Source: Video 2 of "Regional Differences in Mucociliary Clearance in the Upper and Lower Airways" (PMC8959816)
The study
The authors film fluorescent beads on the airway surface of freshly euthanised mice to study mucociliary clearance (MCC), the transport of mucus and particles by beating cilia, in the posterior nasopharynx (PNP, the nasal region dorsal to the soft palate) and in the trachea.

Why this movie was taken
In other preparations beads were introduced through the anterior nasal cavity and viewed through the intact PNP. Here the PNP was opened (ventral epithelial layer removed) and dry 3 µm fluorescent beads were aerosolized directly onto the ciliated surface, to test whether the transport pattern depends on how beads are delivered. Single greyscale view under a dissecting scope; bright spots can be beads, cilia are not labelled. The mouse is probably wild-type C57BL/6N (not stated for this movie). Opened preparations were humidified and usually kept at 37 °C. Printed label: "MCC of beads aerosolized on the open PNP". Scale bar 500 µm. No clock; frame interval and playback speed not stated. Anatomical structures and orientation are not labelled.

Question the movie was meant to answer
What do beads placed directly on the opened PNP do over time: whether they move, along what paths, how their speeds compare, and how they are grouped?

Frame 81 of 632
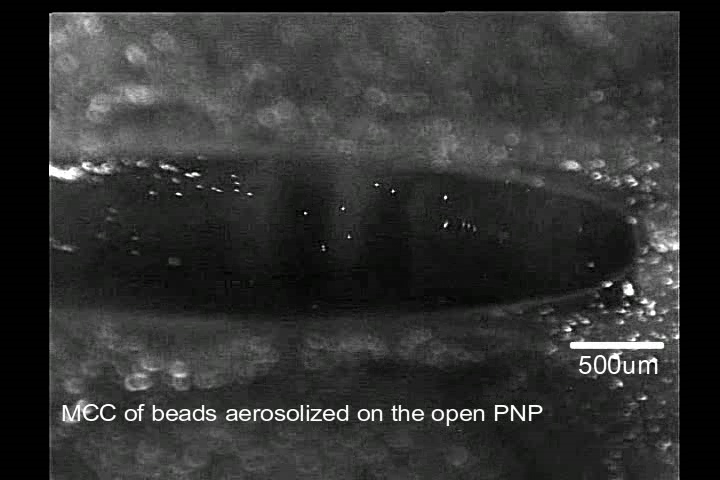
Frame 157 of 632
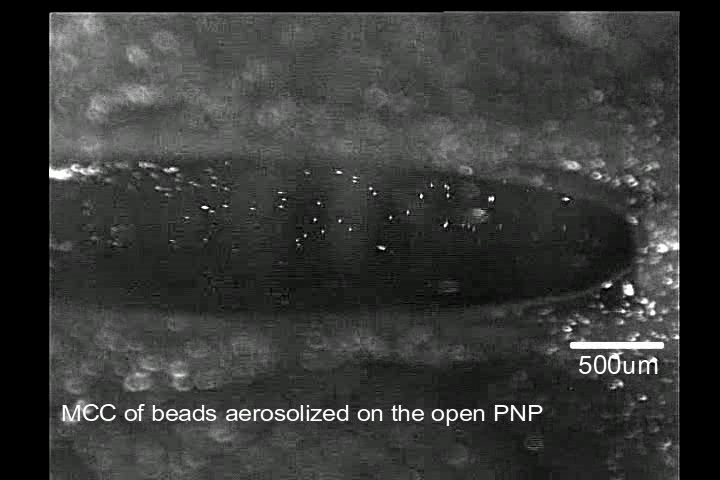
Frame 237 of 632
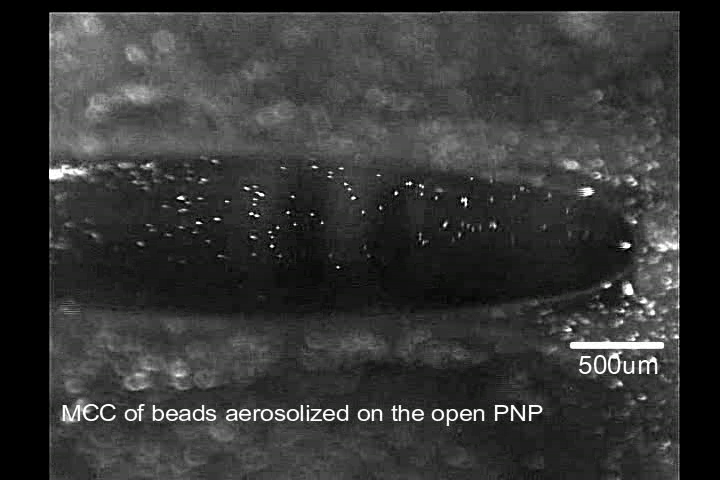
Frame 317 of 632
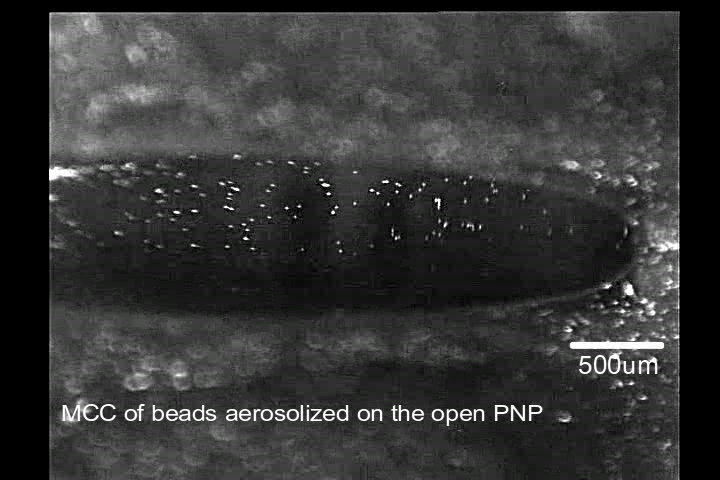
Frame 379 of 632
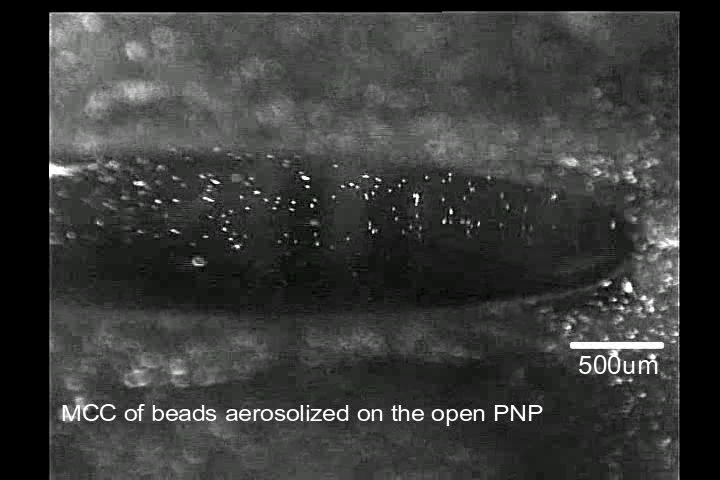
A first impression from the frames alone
Streamlines bend toward one side wall instead of staying parallel to the channel. Seen: beads nearer the rounded end run almost parallel to the channel, while those farther along drift toward the same wall, by up to about 50 µm in 80 frames. The tissue barely shifts in most intervals, so the bend is in the flow. Established: planar polarity of multiciliated cells sets the local transport direction. Inference: the lining may steer its load into a lateral collecting lane. Surface tilt, or altered flow after the ventral layer was cut away, could also bend the paths.

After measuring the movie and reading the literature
Nasal mucus flow bends into an off-centre lane
In one opened mouse nasal passage, beads riding on mucus start out parallel to the opening, then most turn toward the same side and gather in a lane just inside one wall; the cause is untested, and the simplest guess is that the flow follows the shape of the passage.

Mucus in the back of the nose is carried by cilia to the throat. In this movie the passage was opened and dry beads were settled on the moving mucus. The first reader thought the bead paths bend toward one side wall. They do. Why they do cannot be settled here: the true walls below the cut, the surface height, gravity and the cilia were not recorded.

What is seen. All 337 moving tracks head to the same end. In the right-hand part only 13 of 53 lean more than 3 degrees toward the upper wall; in mid-channel 80 of 81 do, and farther on 135 of 150. Single beads bend along their own paths, 55 of 58 in mid-channel. A few beads at the very entrance are already slanted. Tissue hardly moves, block matching agrees, and the main pattern is the same in all four quarters of the movie.

One correction matters. The flow does not run into the wall. At the exit, 12 of 12 tracks next to the wall move away from it, and beads from both sides meet in a lane just inside it, slowing from about 1.75 to 0.67 um per frame.

What is inferred. In the intact nasopharynx of Video 1, 22 of 25 smooth tracks also turn, and so does the wall; in the middle third the two slopes agree within about a degree. This makes a flow that follows the passage the simplest guess. It is not a clean match: nearer the exit that wall turns 9-13 degrees more than the beads, and in Video 2 the cut edges are flat where the flow is steepest. Two movies over small breaches show no consistent bend: 15 of 32 tracks in Video 9, none in Video 8. Depth varies along the channel, since bead blur changes, so some slowing and crowding may be foreshortening. A purely optical bend is less likely because 11 sharply turning tracks do not lose projected speed, but a strongly oblique view is not excluded. Cutting or drag from the exit clump remains open.

The paper calls this motion linear and plots tracks only for an intact nasopharynx. It does not report the bend. The nearest paper I opened finds tracheal transport 9-38 degrees off axis in four mammals. What is left as new is a single flow map of one opened mouse nasopharynx: real, modest, and a new case of a known kind.

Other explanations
1) Intrinsic off-axis ciliary polarity or a lateral collecting lane (the reader's idea), about 0.2. For: direction is stable in 4 of 4 epochs; beads converge on a lane from both sides; visible edges do not explain the turn. Against: Video 9 (15 of 32 tracks) and Video 8 show no bend; Video 1's bend largely accompanies its wall. Test needed: polarity staining; not available. 2) Preparation effect (cutting, mounting, obstruction or drag by the bright clump at the exit), about 0.18. For: one animal; the clump is present from frame 1 and beads slow into it. Against: the pattern does not change as load rises. 3) Surface height or oblique viewing, about 0.12. For: bead blur changes along the channel and flips elongation, so depth varies, and the slowing and part of the convergence near the exit may be foreshortening. Against: in the 11 tracks that turn from about 11 to 32 deg, projected speed does not fall (median ratio 1.10; all 23 turning tracks 1.07, IQR 0.99-1.18); this argues only against a modestly oblique view and assumes constant true speed. 4) Gravity: not testable. 5) Drift, tracking artefact: rejected; non-square pixels could alter angles by roughly a tenth.

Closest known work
PMC8827335 (opened) is nearest: transport in excised cow, pig, sheep and rabbit trachea deviates from the long axis by medians of 9-38 deg, a left-handed helix. Same: organised off-axis ciliary transport of similar angle. Different: trachea, not nasopharynx; no mouse; a general deviation rather than a bend with convergence. PMC8959816 (source, opened): beads on tracheal walls drift to streams on the posterior membrane; PNP called linear. PMC6170422 (opened with search words, no passage matched). PMC5799192 and PMC7242329: abstracts only. Left as new: one measured streamline map of an opened mouse PNP showing a bend and a lane. Older nasal flow maps (e.g. Morgan 1984, cited in the source) were not reachable and may cover it.

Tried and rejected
Tissue drift (at most 1.1 px). Tracker bias (block matching agrees). Dependence on bead load or time (4 of 4 epochs agree in the main regions). Attraction to the wall itself (12 of 12 tracks next to the wall at the exit move away from it). Bright lane as a purely stationary clump (kymograph shows moving, decelerating beads feeding it). A general PNP property (Video 9: 15 of 32 tracks; Video 8: none; but these are small breaches with short fields, and Video 8 has stationary reflections that weaken block matching). Exact wall-following in Video 1 (holds in the middle third only).

